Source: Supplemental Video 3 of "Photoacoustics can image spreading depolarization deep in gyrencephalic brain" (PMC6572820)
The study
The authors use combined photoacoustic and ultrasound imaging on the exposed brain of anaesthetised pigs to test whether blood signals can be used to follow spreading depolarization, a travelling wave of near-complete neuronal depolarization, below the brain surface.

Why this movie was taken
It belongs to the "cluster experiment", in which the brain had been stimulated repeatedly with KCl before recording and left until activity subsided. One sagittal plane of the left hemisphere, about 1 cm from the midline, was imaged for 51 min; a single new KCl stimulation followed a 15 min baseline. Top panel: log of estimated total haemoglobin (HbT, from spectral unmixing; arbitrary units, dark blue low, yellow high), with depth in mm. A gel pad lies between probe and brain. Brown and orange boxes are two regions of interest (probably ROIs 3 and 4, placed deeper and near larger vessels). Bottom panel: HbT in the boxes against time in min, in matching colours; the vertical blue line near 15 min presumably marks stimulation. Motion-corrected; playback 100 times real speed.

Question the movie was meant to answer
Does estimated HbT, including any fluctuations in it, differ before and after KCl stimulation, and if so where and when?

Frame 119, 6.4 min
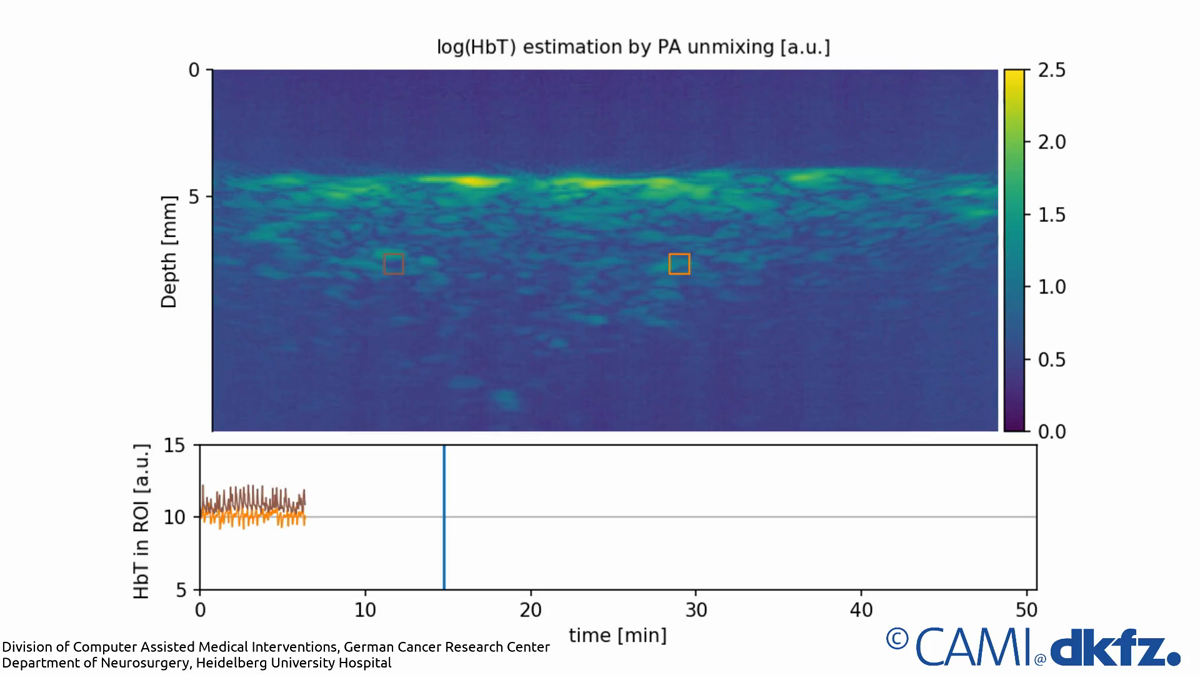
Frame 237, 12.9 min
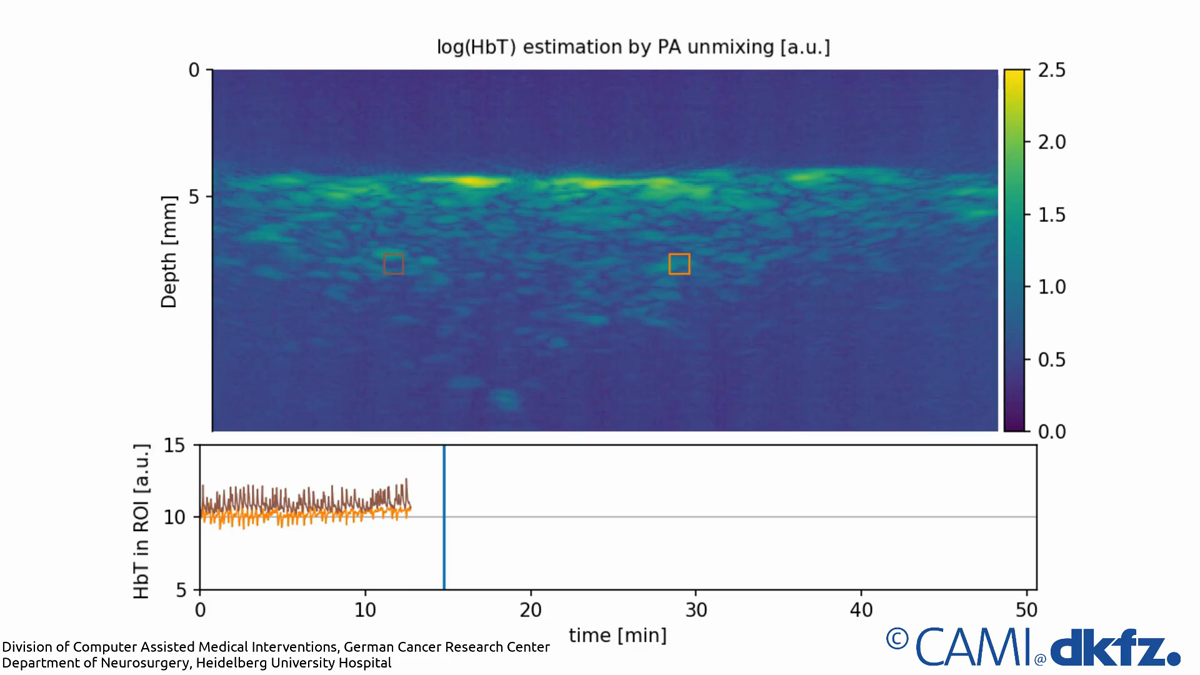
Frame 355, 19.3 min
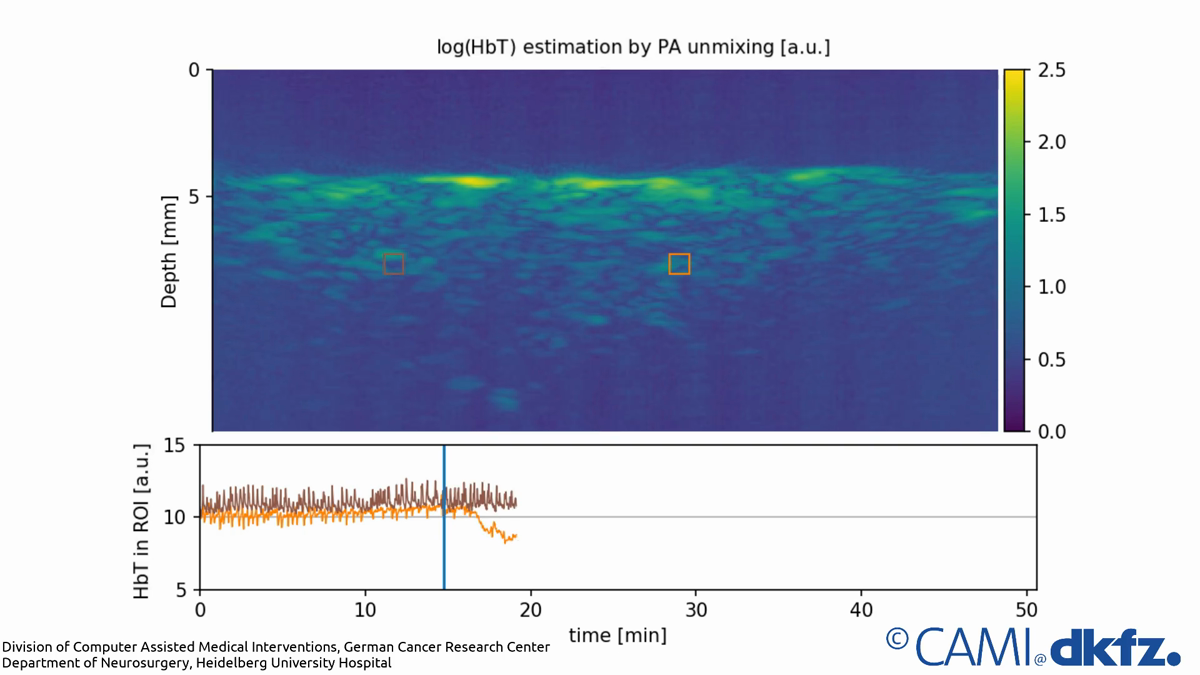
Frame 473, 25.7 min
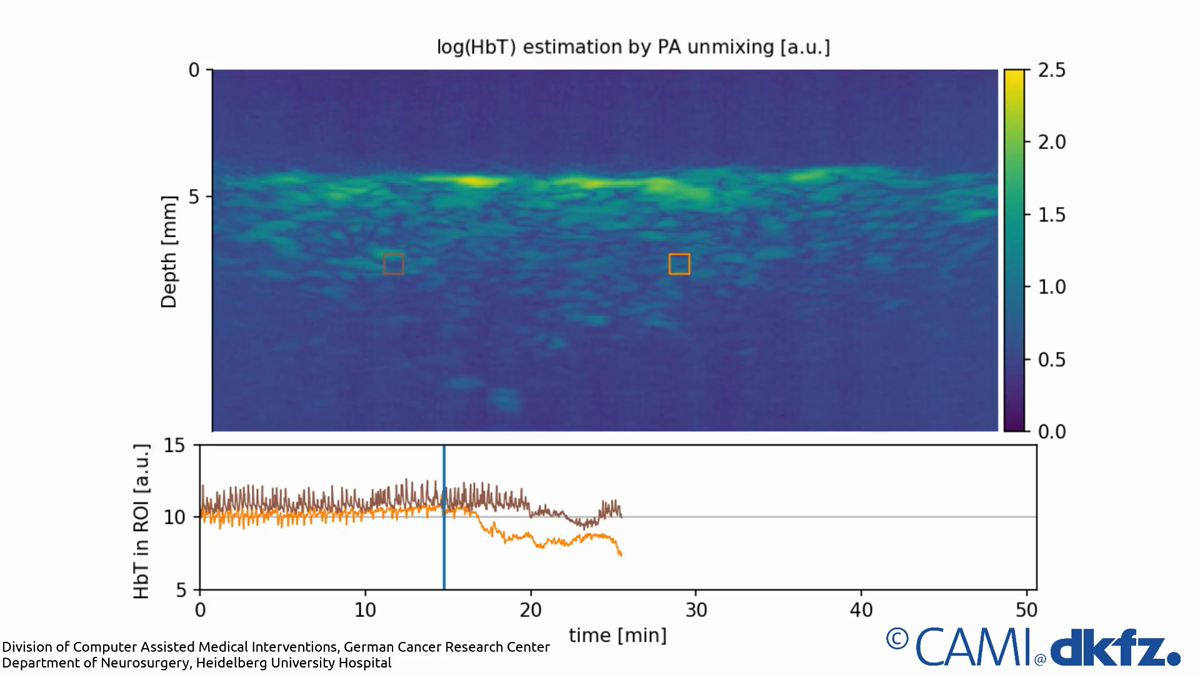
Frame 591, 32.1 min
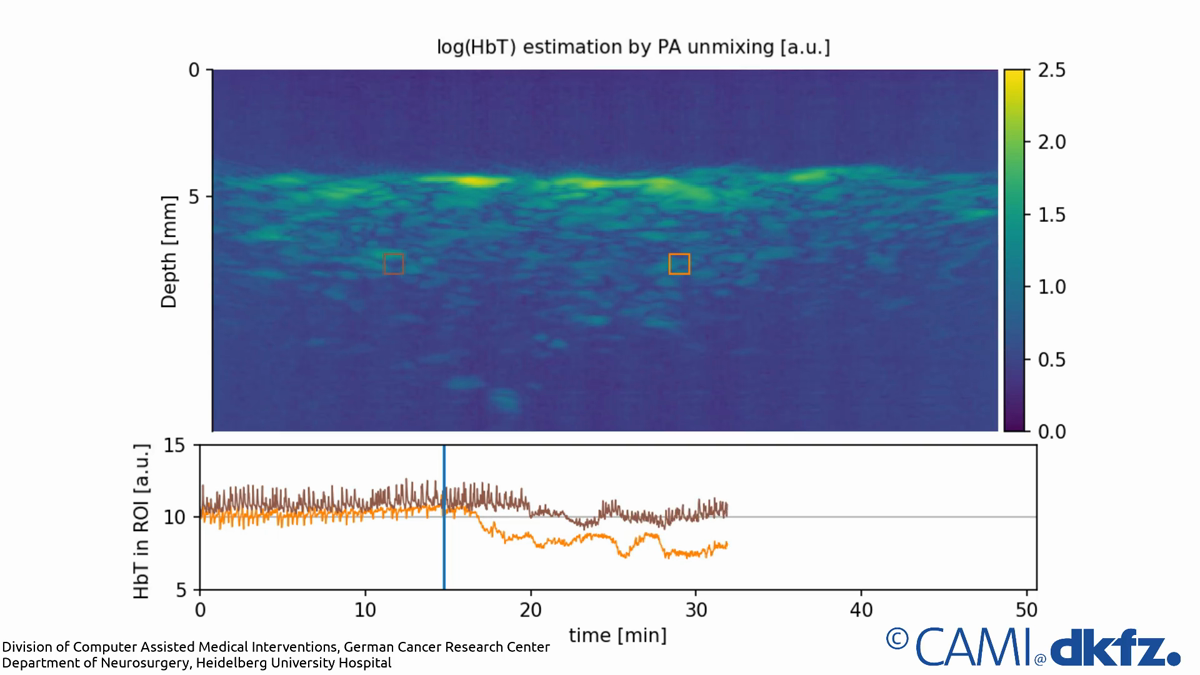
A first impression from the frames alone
Deep blood loss at the orange site starts before the hypoxic front noted in shallower tissue. Orange HbT starts falling near 16.5 min and is already about 9 by 17.4 min. The notes place the first low oxygen saturation in shallower tissue near this site at 18.3 min. At the brown site the HbT step (about 20 min) and hypoxia (19.7 min) nearly coincide. A lead of almost 2 min at one site only does not fit a single vertical front with fixed neurovascular coupling. Possible explanations are that the depolarization reached deep or sulcal grey matter first, that constriction was conducted along a feeding arteriole ahead of the depolarization, or that the tissue moved out of plane early. If depolarization did run deep first, a surface electrode would misjudge its time and route, which bears on the reason for imaging depth.

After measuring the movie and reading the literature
First oxygen-loss wave reached one deep spot first
In one pig recording, the early fall in deep blood signal came together with an oxygen dip at the same spot rather than ahead of it; at that one spot the first of seven waves also reached the deep tissue about 0.4 min before the tissue above it, and the next six came in the opposite order.

What cannot be tested comes first: there is no depth electrode, no B-mode image for this animal, no stated needle depth, one plane and no usable second recording. Cause is therefore open.

The first reader saw haemoglobin at the deep orange site fall near 16.5 min, almost 2 min before the lowest oxygen noted in shallower tissue. The fall is real: fitted onset 16.50 min, from 10.5 to 9.0 by 17.5 min. The comparison set an onset at one depth against a trough at another.

Saturation decoded from Supplemental Video 2 at the same pixels dips twice: slightly from about 16.3-16.5 min (70 to about 59%, bottom near 16.6-16.7), then more strongly near 18.0 min. The published ROI 4 trace has both dips. The reader's own refutation condition is met. Nor is the early fall unique: shallow ROI 2 loses HbT from about 16 min, before its hypoxia at 17.8 min. The authors warn that swelling and illumination shift HbT, and the HbT map is a mosaic of rises and falls, so vessel constriction is not shown.

A narrower point survives. The earliest localized oxygen drop I found is around the orange box at about 16.6 min; a hypoxic band follows about 3 mm to the right at 17.0 min, and a second deep dip at 18.0 min precedes the shallow trough. In that column deep leads shallow by 0.38 min in wave 1 (interval 0.31-0.42) and lags by 0.21-0.83 min in six of six later waves. A fixed depth bias cannot change sign.

Extending the test across the plane limits this. In wave 1 deep leads in 5 of 13 measurable columns, all adjacent, spanning about 4 mm; 2 tie and 6 are shallow-first. The reversal is consistent only in the two central columns and mixed in the three flanking ones. Mid-depth timing is out of order, so this is not a clean climb. I read it as a local, oblique entry of the first wave, possibly along a fold, with two separate waves or residual spectral error as live rivals.

Rat laminar recordings find superficial-first spread even after deep KCl (PMC5742611), so a local deep-first wave is somewhat unexpected. It is plotted in Fig. 5a but not discussed in the text I read. Laminar DC recording at such a site, with B-mode and varied KCl depth over several animals, would decide it. The 2 min blood lead should be dropped.

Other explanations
1. The HbT fall is optical or mechanical (swelling alters fluence, slight out-of-plane motion): about 35% as main cause of the HbT fall. For: the paper says HbT is sensitive to fluence and swelling; HbT never recovers; rises and falls interleave; tissue above also dims. Against: no in-plane shift, little decorrelation at onset; sO2 dips at the same minute.
2. Constriction conducted ahead of depolarization: about 10% at the orange box, where there is no lead left to explain. Not excluded at shallow ROI 2, where HbT declines at least 1.4 min before local hypoxia; shading or swelling fits that equally.
3. Two separate waves (right-going from 16.6, left-going from 18.0 min): about 25%, not separable in one plane and overlapping with the best explanation.
4. Depth order is noise or spectral error: about 15%. Against: the wave-1 sign at the site is outside the bootstrap interval and opposite to six later waves in the same pixels, so a fixed depth bias cannot give it. For: non-monotonic mid-depths and mixed flanking columns, and changing oxygenation could alter spectral bias between waves.

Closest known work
Nearest opened: PMC5742611 (passages). Laminar DC probes in rat: SD starts in supragranular layers and descends, even after infragranular KCl injection; it also cites an older report of preferential deep propagation. Same: depth delays, recurrent waves after KCl. Left as new: one folded-brain site where wave 1 is deep-first and later waves shallow-first, by oxygenation only.
PMC10676372 (passages): full and partial superficial SDs, top-down direction. PMC11816831 (passages): pig SDs, no depth timing in the passages returned.
Abstracts only, not opened: PMC7393358 and PMC4735361 (irregular KCl waves; cortical geometry model), PMC5736969 (anoxic depolarization in layer 4 of slices).

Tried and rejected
HbT ahead of hypoxia at the deep site: rejected. Lead unique to that site: rejected, shallow ROI 2 falls at least as early. Deep-first as a plane-wide property of wave 1: rejected, 5 of 13 columns. A clean climb from deep to shallow: rejected, mid-depths out of order. In-plane motion at onset: none found. Video 1 depth timing: failed its positive control, not counted. Full-rate colour decode gave no output, replaced by a lookup table.

